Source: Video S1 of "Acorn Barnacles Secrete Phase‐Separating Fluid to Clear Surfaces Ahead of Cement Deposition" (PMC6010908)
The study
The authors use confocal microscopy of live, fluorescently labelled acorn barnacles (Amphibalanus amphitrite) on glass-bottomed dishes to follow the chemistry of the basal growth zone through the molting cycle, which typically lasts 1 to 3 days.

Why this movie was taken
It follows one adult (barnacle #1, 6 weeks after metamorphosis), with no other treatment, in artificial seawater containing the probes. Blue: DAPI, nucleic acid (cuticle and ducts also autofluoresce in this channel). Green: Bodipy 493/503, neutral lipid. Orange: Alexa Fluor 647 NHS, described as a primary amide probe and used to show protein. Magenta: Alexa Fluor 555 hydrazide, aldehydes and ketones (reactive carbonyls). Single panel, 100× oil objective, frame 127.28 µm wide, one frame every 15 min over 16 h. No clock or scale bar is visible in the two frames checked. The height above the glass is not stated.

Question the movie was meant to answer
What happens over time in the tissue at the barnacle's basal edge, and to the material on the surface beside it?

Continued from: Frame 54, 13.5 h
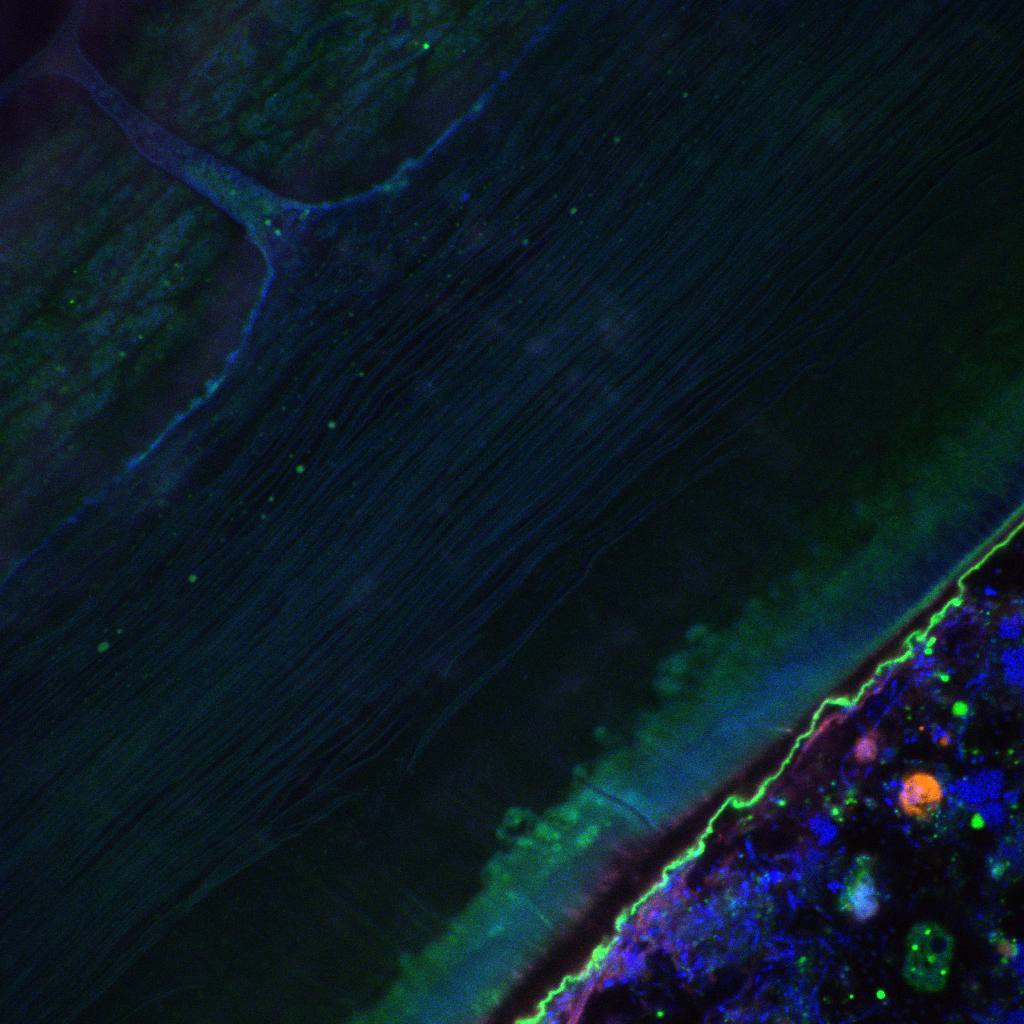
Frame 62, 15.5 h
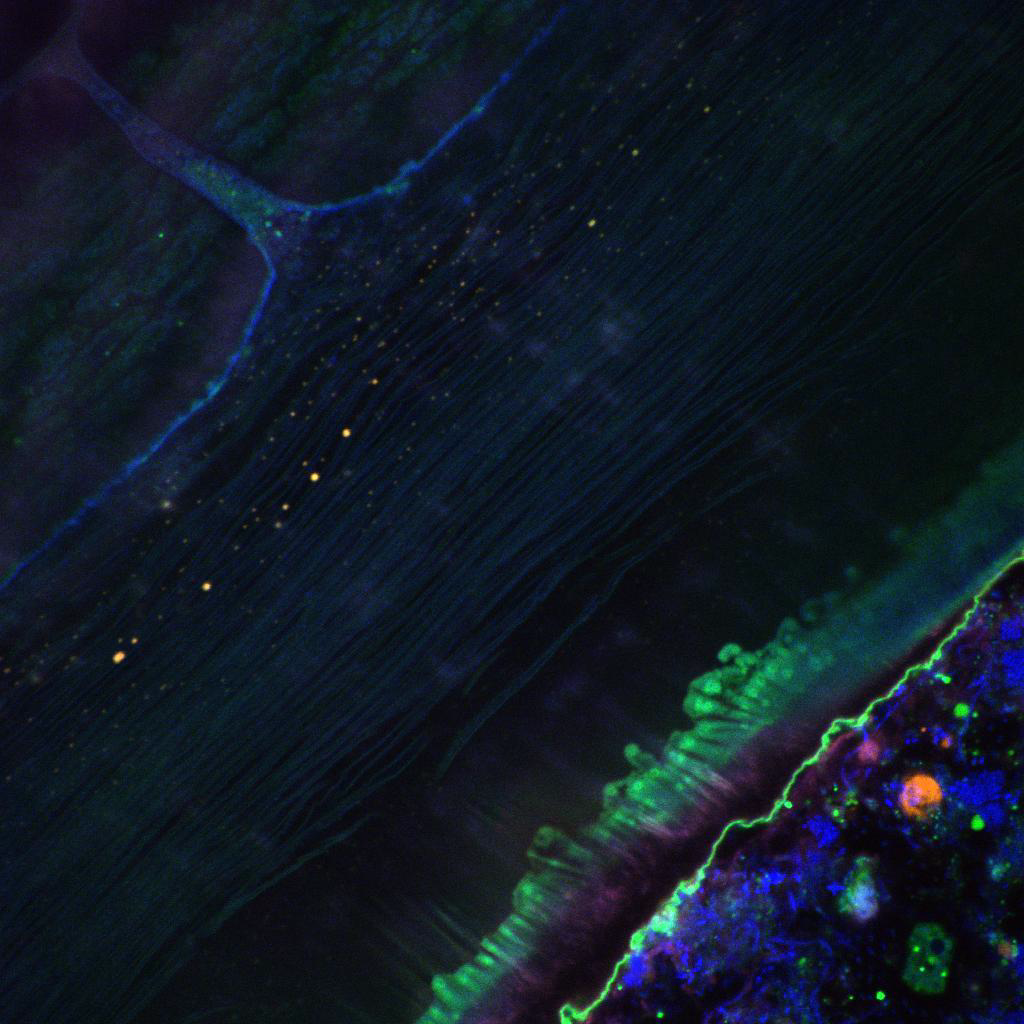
The barnacle's marginal epithelium now appears as a palisade of tall, Bodipy-rich cells, so the lobes noted earlier are probably their rounded inner ends. The change is abrupt, between 14.2 and 14.5 h: along most of the margin the overlying DAPI-channel haze and the duct disappear, while the weakly NHS- and hydrazide-stained zone in front of the cells widens from about 3.5 to 6.5 µm by 14.7 h. The palisade is unlikely to have formed then: a second recording of this margin at another level already shows a similar row at the same place by about 9.9 h. Tissue flexing or lifting through the viewed level is the likelier cause, since the distant deposit stays sharp and fixed; cuticle separation or secretion beneath the cells could produce the lift. In this species, columnar cells anchor the leading-edge epidermis to the shell wall (PMC11293433), and the palisade may be these.

In the same step, a foamy lipid patch appears at one stretch of the front, consistent with a burst of release, though no discharge is seen. The front advances unevenly, about 2–4 µm.

Deep in the fibrous band, existing lipid droplets and many fine puncta gain NHS signal from 14.7 h. Probe has probably reached the interior, by leakage or uptake, so the rim's earlier exclusion is not lasting. Protein newly recruited to droplets or puncta moving into focus remain alternatives.

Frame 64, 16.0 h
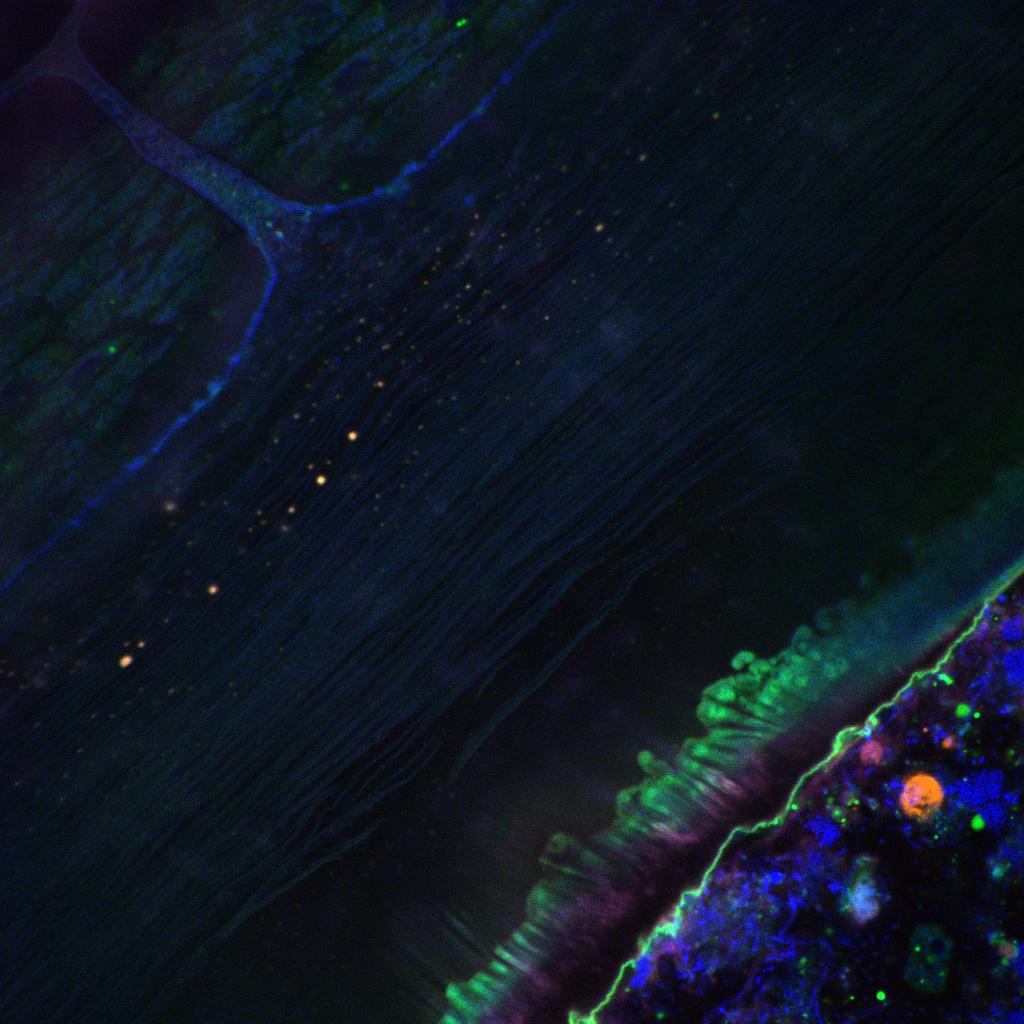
The barnacle's marginal epithelium is catching up with its own lipid front. The palisade moves about 2 µm outward, faster than in the previous hour, while the front gains only about 0.5–1.5 µm, so the weakly stained zone between them narrows slightly. Deeper droplets move about 1 µm and the tissue junction almost none, so the fibrous zone between the junction and the margin is still lengthening. Cell growth or fluid pressure could push the epithelium. The deposit's fixed positions rule out simple lateral drift.

At the front, a small surface droplet stays in contact with the advancing film, and the foamy patch persists without a new burst of lipid. The vacuolated body, probably a protist, loses about half its Bodipy signal at 16.0 h, well ahead of the front. It dimmed as strongly at 12.2 h and recovered, so this probably reflects the cell moving through focus rather than injury.

The internal puncta keep their NHS signal, though many dim as elongated cell outlines sharpen nearby, probably through changing tissue depth. No cuticle is visibly shed, so completion of a molt is not shown.

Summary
The barnacle enlarges its base by extending a flexible, cuticle-bounded margin over ground occupied by microbes and debris. Over 16 h the front advances about 30 µm, slowly at first (about 1 µm/h), fastest between 2 and 5 h (almost 3 µm/h), then at about 1.5 µm/h. From about 5 h the deep tissue junction barely moves, while displacement grows steadily across the fibrous zone, so this zone lengthens and the marginal tissue is carried outward. Between 2.8 and 3.6 h a lipid-rich layer becomes distinct outside the cuticle. It meets and absorbs surface droplets (4.6–9.1 h), surrounds protein clumps, thins, then is replenished (9.9–11.4 h) and coalesces into a film by 13.5 h. A weakly NHS-stained space opens behind it, probably containing fluid or secretion. The lipid probably displaces water and loosens biofilm before adhesion. A later review describes such a clearing, hydrophobic secretion at this animal's leading edge (PMC11293433), but it draws on this same line of work, and adhesion is not shown here. Inside, wavy strands pull taut with transient ribs between 7.9 and 8.1 h, and the marginal tissue becomes a distinct band. A palisade of tall cells comes into view at 14.2–14.5 h, probably as tissue flexes or lifts, since a second level of the same margin shows a similar row by 9.9 h. No cuticle is visibly shed.

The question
The movie answers it partly. The tissue expands and its margin reorganizes, while a lipid front takes over the adjacent surface. The frames at 0.0, 3.6, 9.4 and 13.5 h show the lipid resolving from the mixed rim and the protein- and carbonyl-rich belt disappearing as the front crosses it. In the densest part of the belt, NHS signal holds until the front arrives, then falls by about nine tenths within roughly two hours, so the loss follows contact. A large protein body farther out remains bright to 16.0 h, arguing against general bleaching or wholesale loss of NHS signal. DAPI-positive material remains abundant ahead of the front, so microbial killing is not shown. The lipid's source, whether deposit is dissolved, lifted or overridden, and the molt stage remain unresolved in this single plane of one animal.

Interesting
1. Internal droplets and puncta gain NHS signal from 14.7 h, after strong signal had been confined outside. The second level of this margin brightens at the same time, so the gain is not confined to one focal plane. The cuticle may become permeable, or cells may take up labelled material or load protein onto lipid. The gain is clear, its cause uncertain. Adding a size series of inert dyes at different cycle stages, with z-stacks, would separate leakage from uptake.

2. Extension is spread through the fibrous zone, which widens by about a third between 8.4 and 16 h. Its inner boundary moves about 1–2 µm and its outer fibres about 15 µm, while the front gains about 12 µm. Existing basal cuticle is reported to stretch during radial growth (PMC11293433), and the fibres may be such cuticle; hydraulic pressure or growth at the margin could pull it. I am fairly sure of the strain pattern, less so of the mechanism. Tracking beads and tissue in three dimensions while altering osmolarity, and labelling dividing cells, would test this.

3. Probable protists live beside the advancing margin, entering and leaving the same pocket (from 2.8 h, gone by 6.3 h), and one dims, recovers and dims again (12.2 and 16.0 h). Roaming and focus explain this at least as well as flight from, or harm by, a secretion. Confidence in any effect of the barnacle is low. Viability dyes, volumetric imaging and exposure of protists to collected secretion would distinguish these.

